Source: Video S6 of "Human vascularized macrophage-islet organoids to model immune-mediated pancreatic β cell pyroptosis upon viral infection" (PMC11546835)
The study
The authors build vascularized macrophage-islet (VMI) organoids by mixing human embryonic stem cell-derived pancreatic endocrine cells (about 70-80%), endothelial cells (10-20%) and unstimulated macrophages (2-5%), and use them to study how immune cells affect beta cells during viral exposure.

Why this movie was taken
It is part of the functional testing of the organoids, before any virus experiment. A living VMI organoid is filmed with a green calcium dye (written "Flu4" in the paper, presumably Fluo-4; brighter when calcium rises) under high glucose, 20 mM D-glucose. One green channel on black, one panel, no labels. The endocrine cells come from the INS-GFP line MEL-1, so some green could be insulin-reporter GFP; the paper does not say how the two were separated, nor which cell types are in view. One frame was captured every 500 ms; the file repeats frames (366, about 151 distinct). No clock or scale bar is visible, and the time of glucose addition is not given.

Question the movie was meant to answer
Does the calcium signal in cells of the organoid change over time under high glucose, and if so, in which cells and how?

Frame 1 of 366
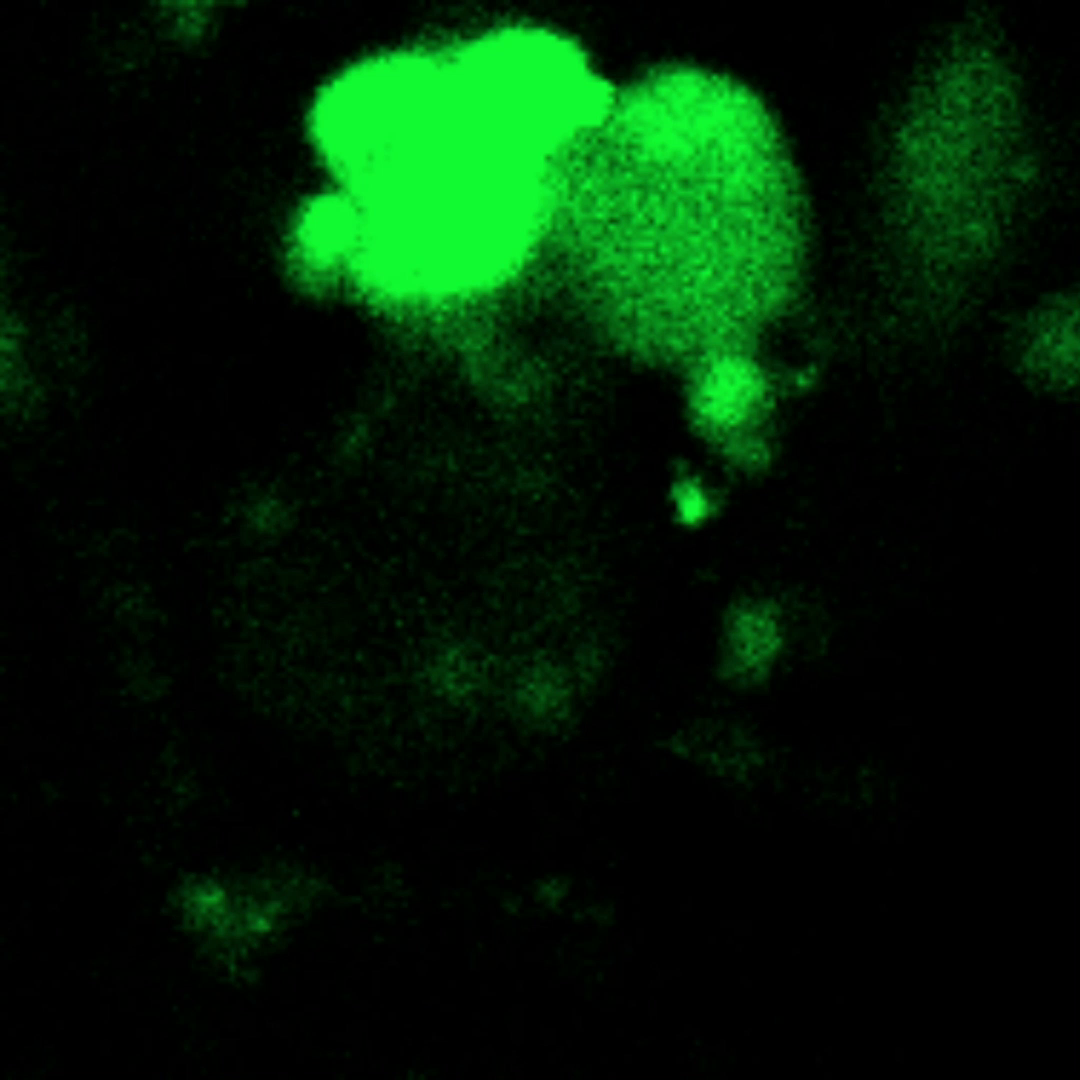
A vascularized macrophage-islet organoid combines stem-cell-derived endocrine cells, including beta cells, with endothelial cells and a few macrophages. In mature beta cells, glucose metabolism raises ATP/ADP, closes K-ATP channels and depolarizes the membrane; calcium then enters through voltage-gated channels and triggers insulin granule release. Gap junctions can spread this activity between neighbours. The experiment asks whether the organoid's cells show such calcium changes in 20 mM glucose, using a dye that brightens as calcium rises.

At the outset the cells differ widely in signal. One tight, lobed cluster, probably several rounded cells, is already at the detector's ceiling, so any further calcium rise there would be hidden. The large rounded body against it, perhaps one cell or a few, is intermediate and brighter at its far cap, leaving room to report change either way. Below them, a broad area is barely above background with a few faint spots, which fits cells with low calcium, little dye or a position out of focus.

One frame cannot separate high calcium from heavy dye loading, INS-GFP or a leaky, dying cell; the small bright bodies nearby could be cell fragments or processes. Cell identities are unknown, and because glucose timing is not given, this may not be a resting baseline.

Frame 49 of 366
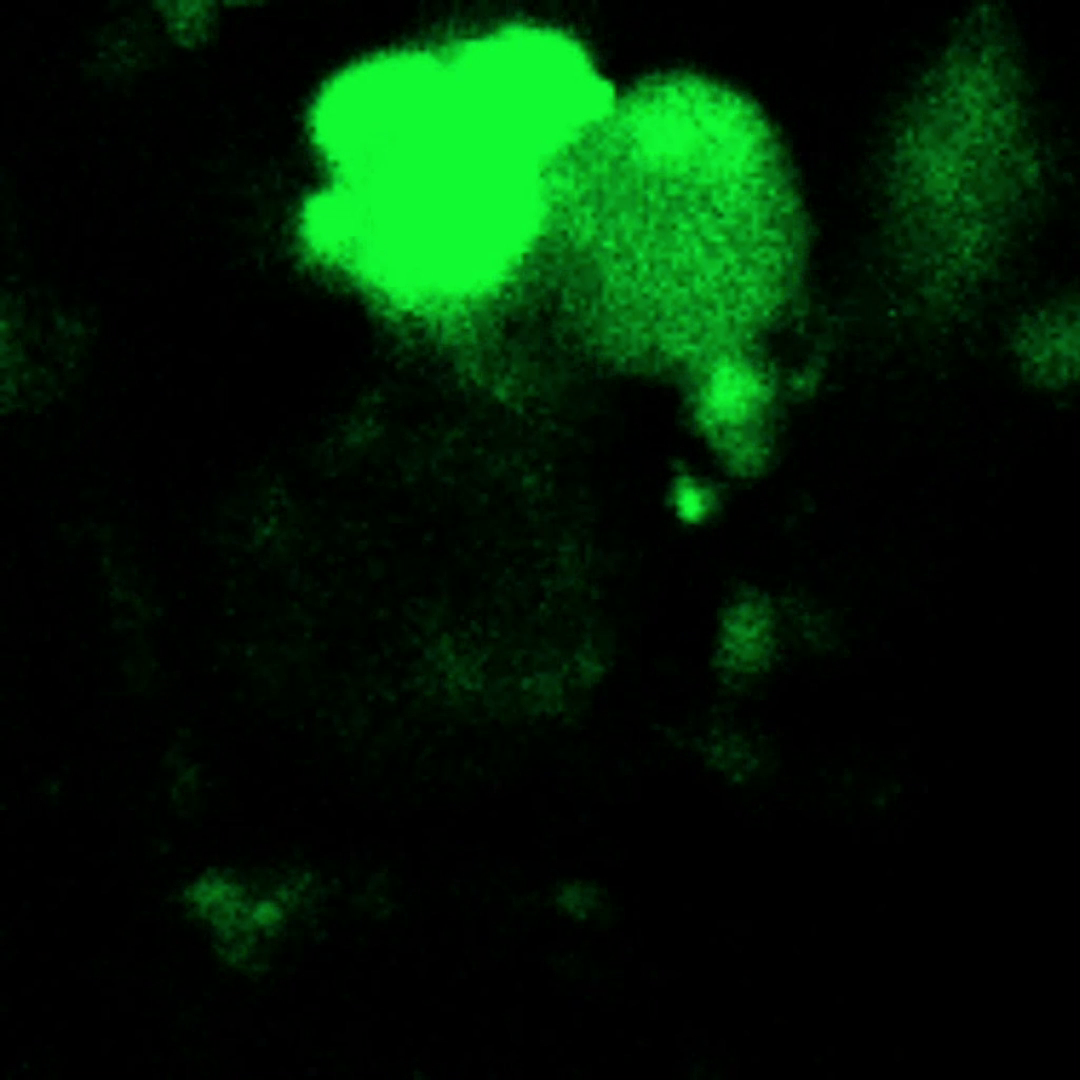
Over the first 4 s the cells show no strong calcium transient or wave, but the broad dim area below the cluster flickers faintly. Its lower, outer part brightens by about half at 0.5 s, holds for another image and falls back by 1.5 s, with a smaller bump near 3 s, while its centre stays dark. Nearby structures do not brighten with it, so a small, brief calcium rise in part of that area is more likely than a focus shift across the field, though a local shift is not excluded. It then ends dimmer than it began.

The large rounded body, the best place to see a response, keeps its intermediate signal and brighter cap, so its calcium is probably steady on this timescale. The saturated cluster cannot report a rise. The cleft between the cluster and the little lobe on its flank fills in as the lobe's outer edge thins, which fits slight tissue movement better than signalling.

Four seconds say little about glucose. In mouse islets, fast calcium oscillations last about 2-15 s, come about five times a minute and ride on far slower ones (PMC8021717), so these cells could be between events, on a plateau or unresponsive.

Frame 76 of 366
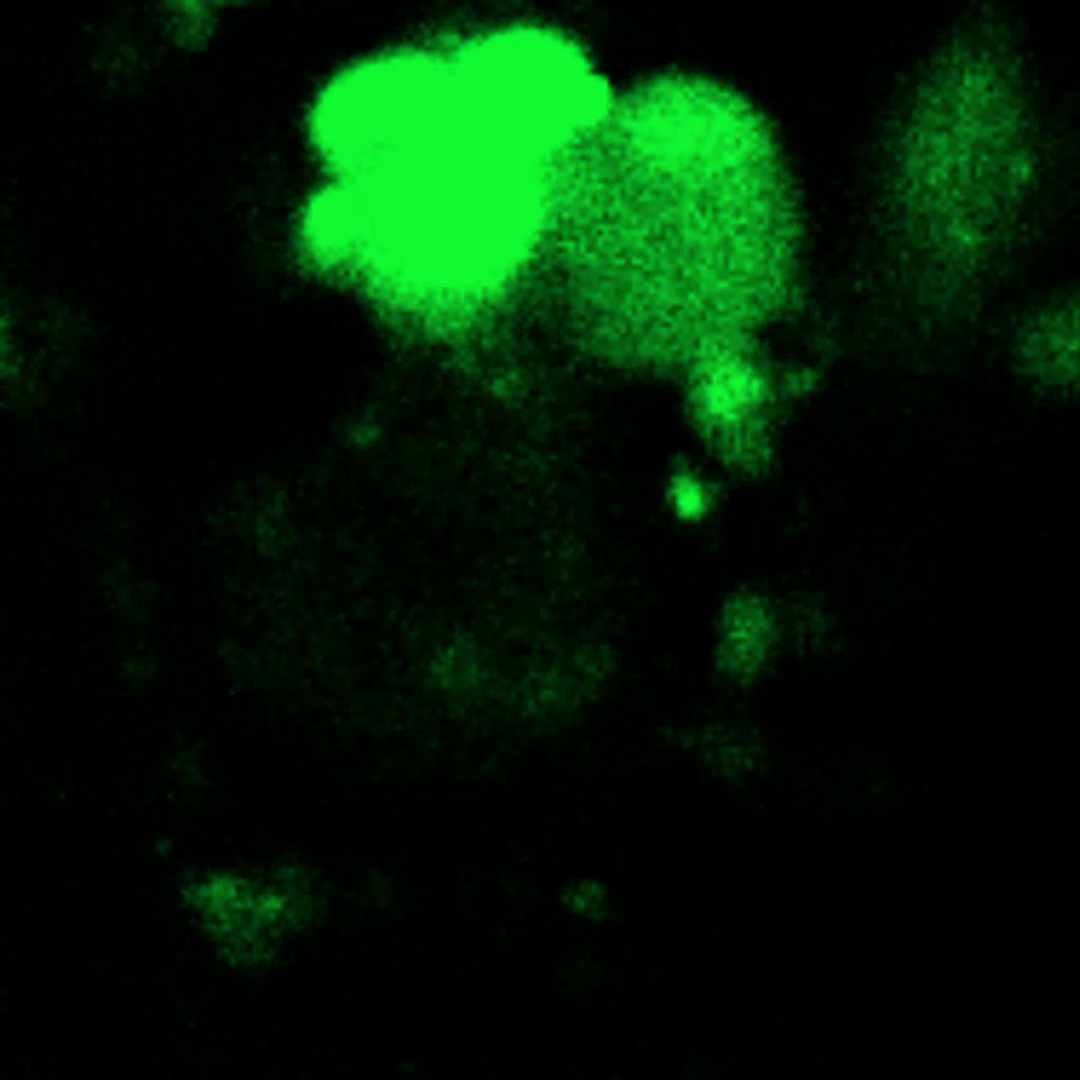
The organoid's cells show no calcium transient or spreading wave over these 2 s. The large rounded body holds its intermediate signal and brighter cap, so its calcium is probably close to steady, and the saturated cluster cannot report a rise. The broad dim area stays near its lower level, with no repeat of its earlier flicker.

The small changes elsewhere fit movement or a focal shift better than signalling. The lobe on the cluster's flank keeps its place and brightness, while the lower part of the small body beneath the rounded one has thinned again. The elongated dim cell and the faint area below the cluster show slightly crisper specks as edges shift by small amounts, as expected if the optical plane moved slightly through the tissue.

A sustained plateau, a quiet phase between oscillations and no response to glucose all remain possible.

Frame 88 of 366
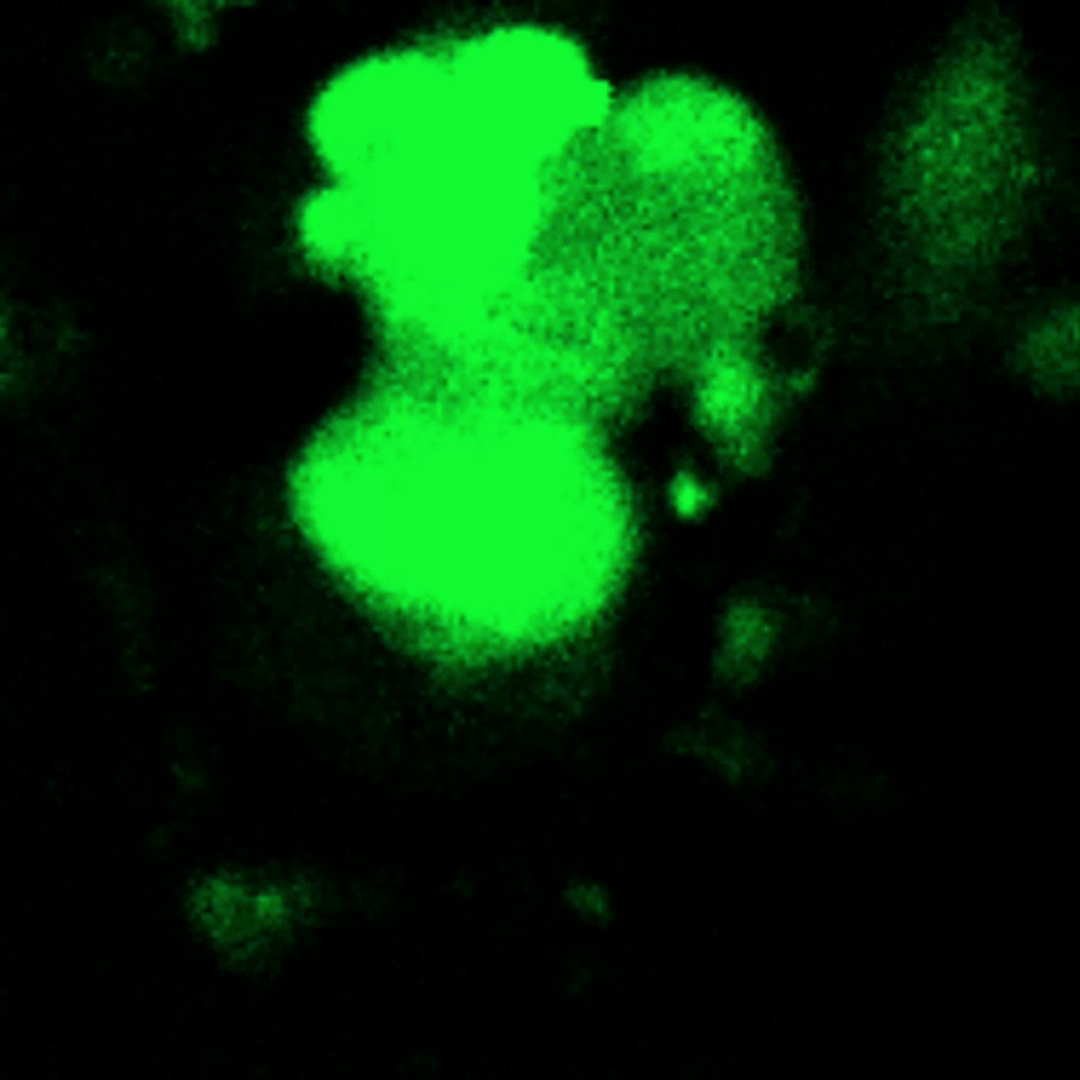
One cell, or a tightly joined group, beneath the cluster has probably undergone a large, abrupt calcium rise. It goes from near background to the recording's ceiling between two images taken 0.5 s apart, then stays high for at least another 0.5 s, so the peak itself is hidden. A signal appears with it in the zone linking it to the cluster and the base of the rounded body; this could be adjoining cytoplasm, another cell or out-of-focus light.

INS-GFP cannot accumulate this fast. Opening of voltage-gated calcium channels after glucose-driven depolarization would fit, as would release from internal stores. The neighbours keep their places, which argues against a field-wide focus shift. The side of the rounded body facing the event brightens by about a tenth while its far side does not, so this may be scattered light or slight coupling rather than a full response.

The dim area beyond the bright cell's lower border does not change, so it may belong to a different, wider body at another depth or around it. If this is calcium, the bright cell was already dye-loaded but low in calcium. Its identity, and whether glucose was the trigger, remain unknown.

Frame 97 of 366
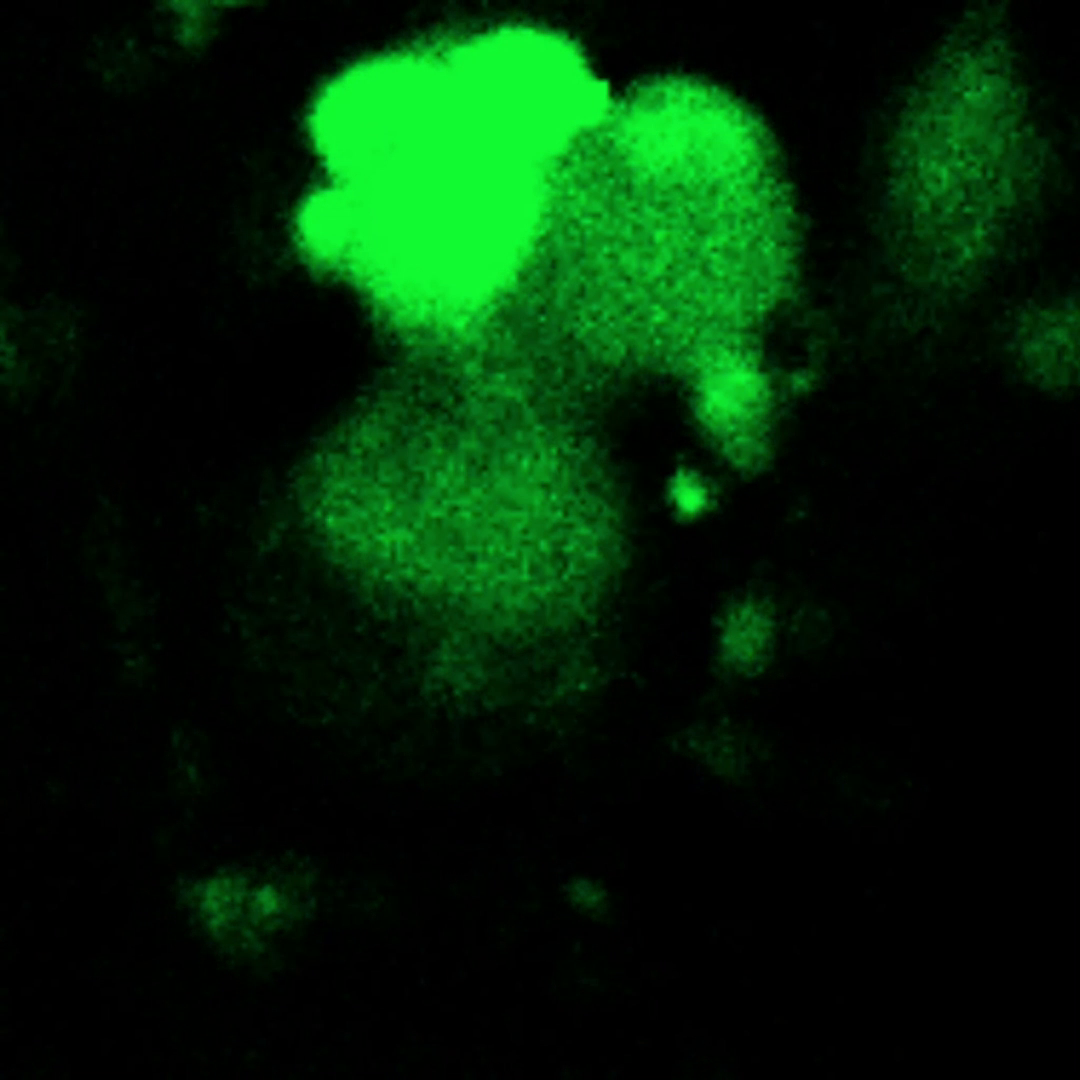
The bright cell, or joined group, beneath the cluster is now bringing its calcium back down. Within about 1 s it drops from the recording's ceiling to less than half of it, now weak and grainy but still clearly above background, so recovery is incomplete. The early decay is hidden because the peak was clipped.

Its outline stays in place while it dims, which strengthens the reading of a calcium transient over a cell moving into view. A fall this fast probably means influx or store release has slowed while pumps and exchangers clear calcium into the ER and out of the cell. It also argues against a lasting calcium overload in a dying cell.

The linking zone fades in step, so it shared the event or carried its blur. The rounded body stays intermediate, with no visible spread. In mouse islets, fast calcium oscillations thought to follow electrical bursts last about 2-15 s (PMC8021717), so a brief burst is possible here, but neither a beta-cell identity nor a glucose trigger is established.

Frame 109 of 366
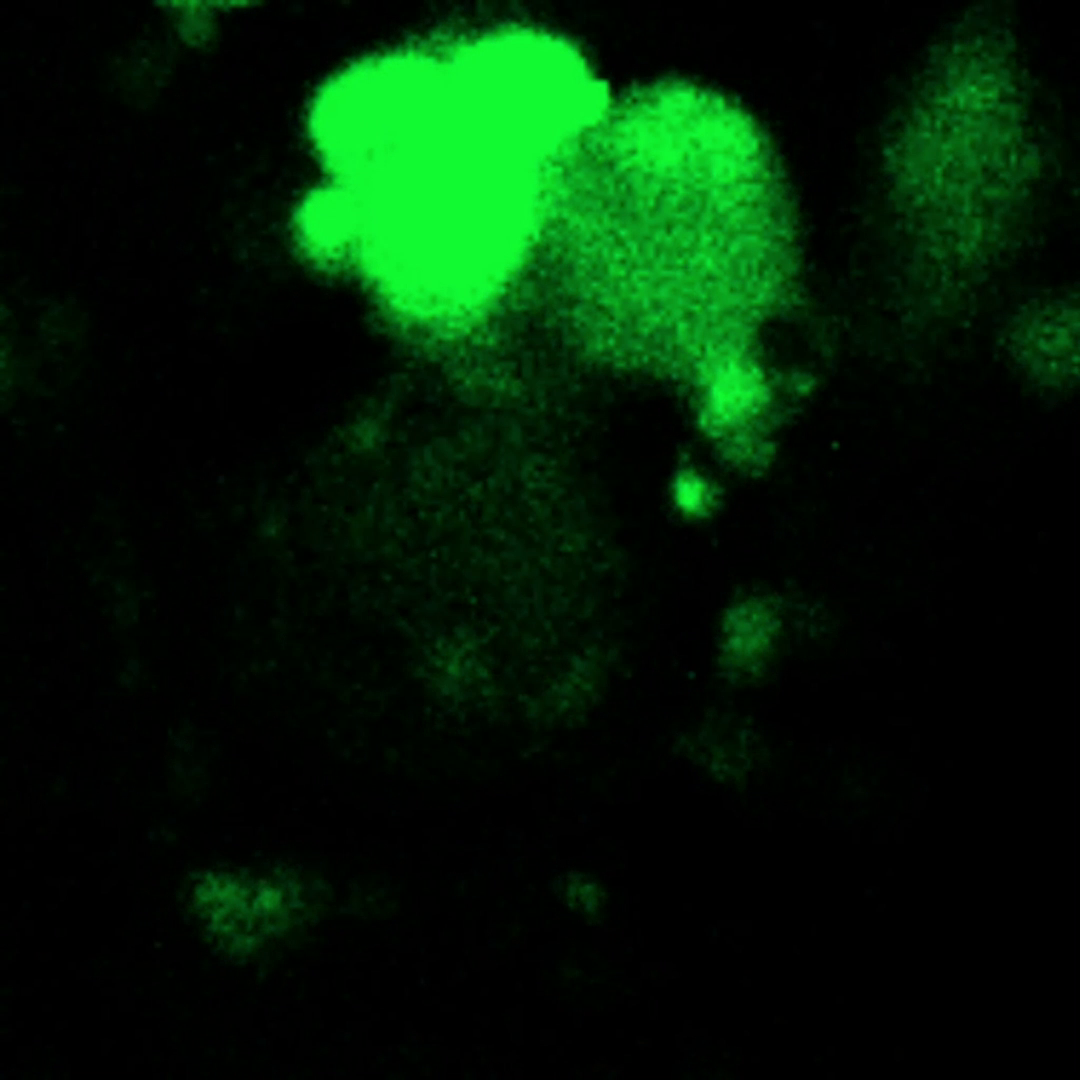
The responding cell, or joined group, has brought its calcium most of the way back, about 2.5 s after the rise. Its grainy residual signal fades only modestly over the first 0.5 s, then drops steeply, leaving roughly a twentieth of the visible rise. Calcium entry or store release has probably stopped, leaving ER and plasma-membrane pumps, perhaps with sodium-calcium exchange, to clear the remainder.

The faint specks seen there before the event are visible again while neighbours hold their positions, which further favours a reversible calcium transient over a cell moving through focus. The wider dim area below has also faded by about a third, from lower calcium there or a slight focus change. The cluster's lower tip stays extended toward the responding cell even though that cell has dimmed; this could be slight movement or a lasting rise at the cluster's edge, which saturation hides.

The linking zone darkens too, so its extra glow belonged to this event or its blur. The rounded body keeps roughly its intermediate signal, so no delayed wave is seen reaching it; weak coupling or a different cell type could explain this. One pulse cannot show whether glucose drives repeated activity; a second in the same cell would be informative.

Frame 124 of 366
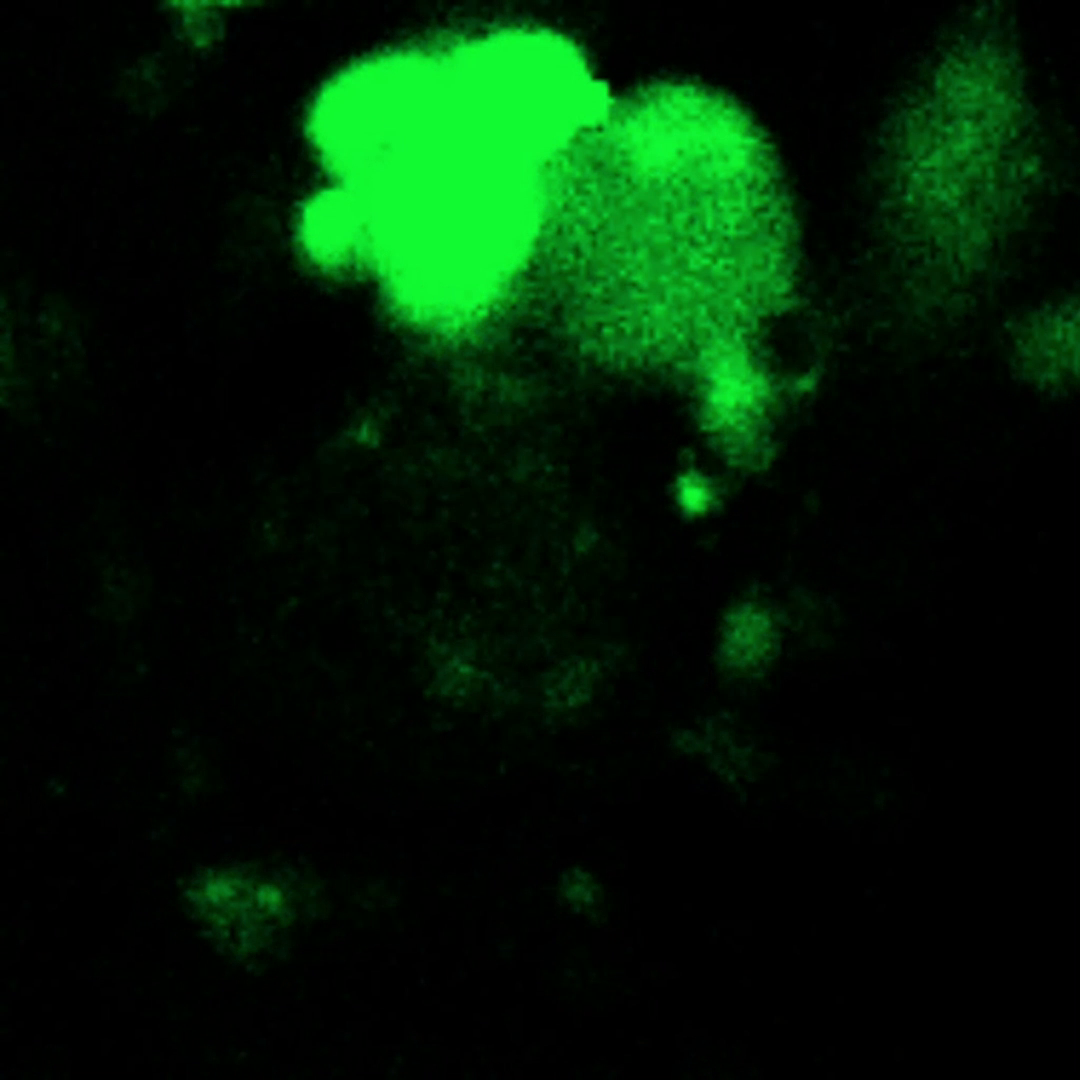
The cell, or joined group, that pulsed is finishing a slow tail of calcium recovery, its weak, even haze thinning over about 1 s until mainly the faint specks remain. With this tail the whole pulse lasted about 3.5 s. A fast fall followed by a slow tail is typical of calcium clearance. Pumps work more slowly as calcium nears rest, while buffers, and possibly mitochondria, release what they took up. The dye's own binding can also prolong the tail. The remaining specks, several of them along the lower margin, are probably dye in organelles or small processes.

No second pulse begins, and neither the rounded body nor the elongated dim cell shows a delayed rise. The event therefore still looks local among the cells that can report one; the saturated cluster cannot. A second of quiet is too short to rule out repeated activity, and the glucose link remains open.

